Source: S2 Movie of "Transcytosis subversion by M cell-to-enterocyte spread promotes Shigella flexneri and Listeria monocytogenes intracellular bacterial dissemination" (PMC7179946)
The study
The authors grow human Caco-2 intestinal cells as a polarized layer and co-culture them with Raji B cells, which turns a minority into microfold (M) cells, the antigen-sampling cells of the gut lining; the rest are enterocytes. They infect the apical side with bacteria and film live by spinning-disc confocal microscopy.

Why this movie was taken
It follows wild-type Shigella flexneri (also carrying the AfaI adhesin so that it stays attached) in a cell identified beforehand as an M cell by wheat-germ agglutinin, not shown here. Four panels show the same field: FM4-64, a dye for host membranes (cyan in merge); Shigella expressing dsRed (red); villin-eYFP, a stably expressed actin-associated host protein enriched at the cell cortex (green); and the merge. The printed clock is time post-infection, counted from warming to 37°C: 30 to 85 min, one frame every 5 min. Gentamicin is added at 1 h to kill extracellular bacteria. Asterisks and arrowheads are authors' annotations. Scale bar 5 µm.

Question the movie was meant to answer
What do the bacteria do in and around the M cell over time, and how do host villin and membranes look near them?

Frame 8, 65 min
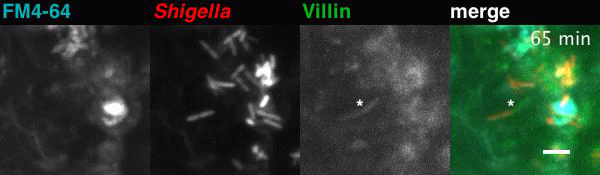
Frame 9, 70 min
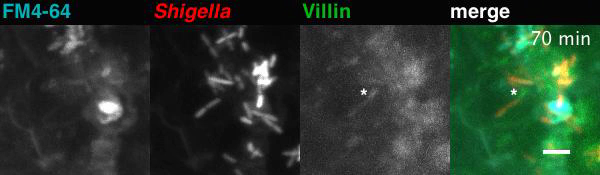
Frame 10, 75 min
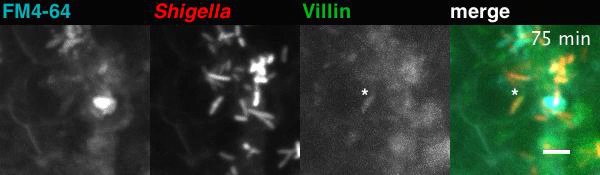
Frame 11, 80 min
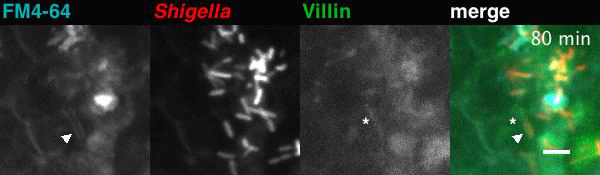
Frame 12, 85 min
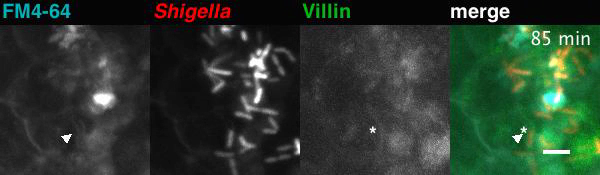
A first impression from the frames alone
A membrane sleeve appears within one interval, shortens behind the rod and loses villin while the rod still advances. Seen: paired FM4-64 lines about 1.5 µm apart, absent at 75 min, flank the rod and extend about 3 µm behind it at 80 min, with faint villin between them. By 85 min the rod has moved another 2 µm, the sleeve outline is shorter and curved, and villin is near background. Known: protrusions in other epithelial cells contain an actin tail and may last tens of minutes before resolving. Inference: an M cell can form a cell-to-cell spread protrusion, and villin may leave the tail early or actin may be remodelled in the neck. The sleeve could instead be narrowing, or continuing out of plane.

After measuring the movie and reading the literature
Membrane sleeve behind a spreading Shigella shortens
In one event, a Shigella leaving an antigen-sampling gut cell trails a thin sleeve of host membrane that looks about 30 to 40 percent shorter five minutes later in the one plane shown, while the host protein villin inside it hardly changes, so neither closure of the neck nor loss of villin is shown.

What cannot be tested comes first. Whether the neck closes needs the z-stack and later frames; whether the rod has entered a neighbour needs separately labelled membranes; whether villin leaves before actin needs an actin label. The movie offers none of these, and it holds one event.

When Shigella leaves one epithelial cell for the next, its actin tail pushes it into a finger of host membrane. The authors present this movie as evidence that this happens from M cells, and their figure outlines the finger at 80 minutes. The reader asked what happens in the next five minutes.

The finger is real. At 80 minutes two FM4-64 lines run beside one rod and continue about 3 to 4 µm behind it. A double-line filter scores 5 to 9 there against a 95th percentile of 2.7 at random positions, and nothing at the same places at 70 and 75 minutes. Among 24 rod-images tested along the shaft, this one alone was positive. The same rod at 85 minutes was not, because a bright neighbour spoils that measurement; there only the part behind the rod can be read.

At 85 minutes the rod has gone 1.7 µm further. The sleeve behind it is 28 to 41% shorter at four of four usable thresholds; two stricter ones cannot be compared. Its old base is gone and it is bent. A stationary membrane stayed sharp, so the whole image did not lose focus, but one sleeve tilting out of the displayed plane would look the same.

The villin claim does not hold. A first test fell below its null, but it ran along the rod's straight axis, off the bent sleeve, and the authors' star lies close by. With the star masked and the sleeve followed, villin inside it averages 10.7 grey levels above its flanks at 80 minutes and 8.6 at 85, with overlapping ranges. Villin on motile rods also swung more than this before any sleeve existed.

Identity is also uncertain: a two-rod chain at 70 minutes, one object at 75 and two rods at 80 with matching total brightness suggest the rod in the sleeve is one of two sisters.

Neck collapse after elongation is already described for Shigella in intestinal cells (PMC4786538; PMC12165337), with a mean of 36 minutes in protrusions (PMC4236203). At most this is one possible M-cell instance of a known step. The protrusion is the paper's own result; the last-frame shortening is undescribed in what I read. I rate it low.

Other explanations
(a) Base tilted out of plane or a different z shown, no real shortening: about 0.55. For: curvature changes, and rods enter and leave the plane. Against: lines nearer the rod and a static membrane stay sharp; that excludes global defocus only.
(b) Early villin loss while actin persists: about 0.03. For: the unmasked straight-axis ridge test fell. Against: masked, along-sleeve villin is 10.7 then 8.6; no F-actin label.
(c) Actin and villin collapse together in the neck, as proposed in HT-29 cells: about 0.15, inside the neck-narrowing option. Against: villin persists along the visible sleeve; the vanished base is untested.
(d) Pre-existing membrane fold: about 0.05. Against: nothing at these positions at 70 and 75 min.
(e) dsRed bleed-through: about 0.03. Against: lines flank the red peak and continue about 3 µm where there is no rod. It may add to the filled FM4-64 ridge at 75 min.
(f) Compartment already on a collapsed tether: about 0.05. Against: a wide double line still trails the rod at 85 min.

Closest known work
PMC7179946 (source, opened in passages): same movie and protrusion; does not discuss shortening. PMC4786538 (opened in passages; review), the nearest: Shigella protrusions in intestinal cells elongate, then the neck collapses to a tether, likely reflecting actin collapse. Same order if closure is real; differs in host cell and markers. PMC4236203 (opened in passages): HT-29, membrane-YFP, 5-min frames, mean 36 ± 2.5 min in protrusions; under 25% (13/60) fail and return the bacterium. PMC12165337 (opened in passages): neck actin collapse gives vacuole-like protrusions, then Dynamin 2 recruitment at scission. PMC3874788 and PMC4560970 unavailable. My searches for villin returned no title or opening on villin in Shigella protrusions other than the source. What is left as new: only that one M-cell protrusion looks shorter after 5 min.

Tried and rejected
Villin near background: first accepted as undetected, then overturned by masking the star and following the bent sleeve. My first length estimate (3.5 to 1.9-2.5 µm) was replaced by threshold-swept lengths, which fail at the two highest thresholds. Straight measurement along the rod axis at 85 min missed the bent sleeve. First null run crashed, fixed in a check. FM4-64 whole-panel drift (3-4 px in early pairs) disagreed with villin and static membrane and was not used. Values beside the rod at 85 min are negative and uninterpretable.

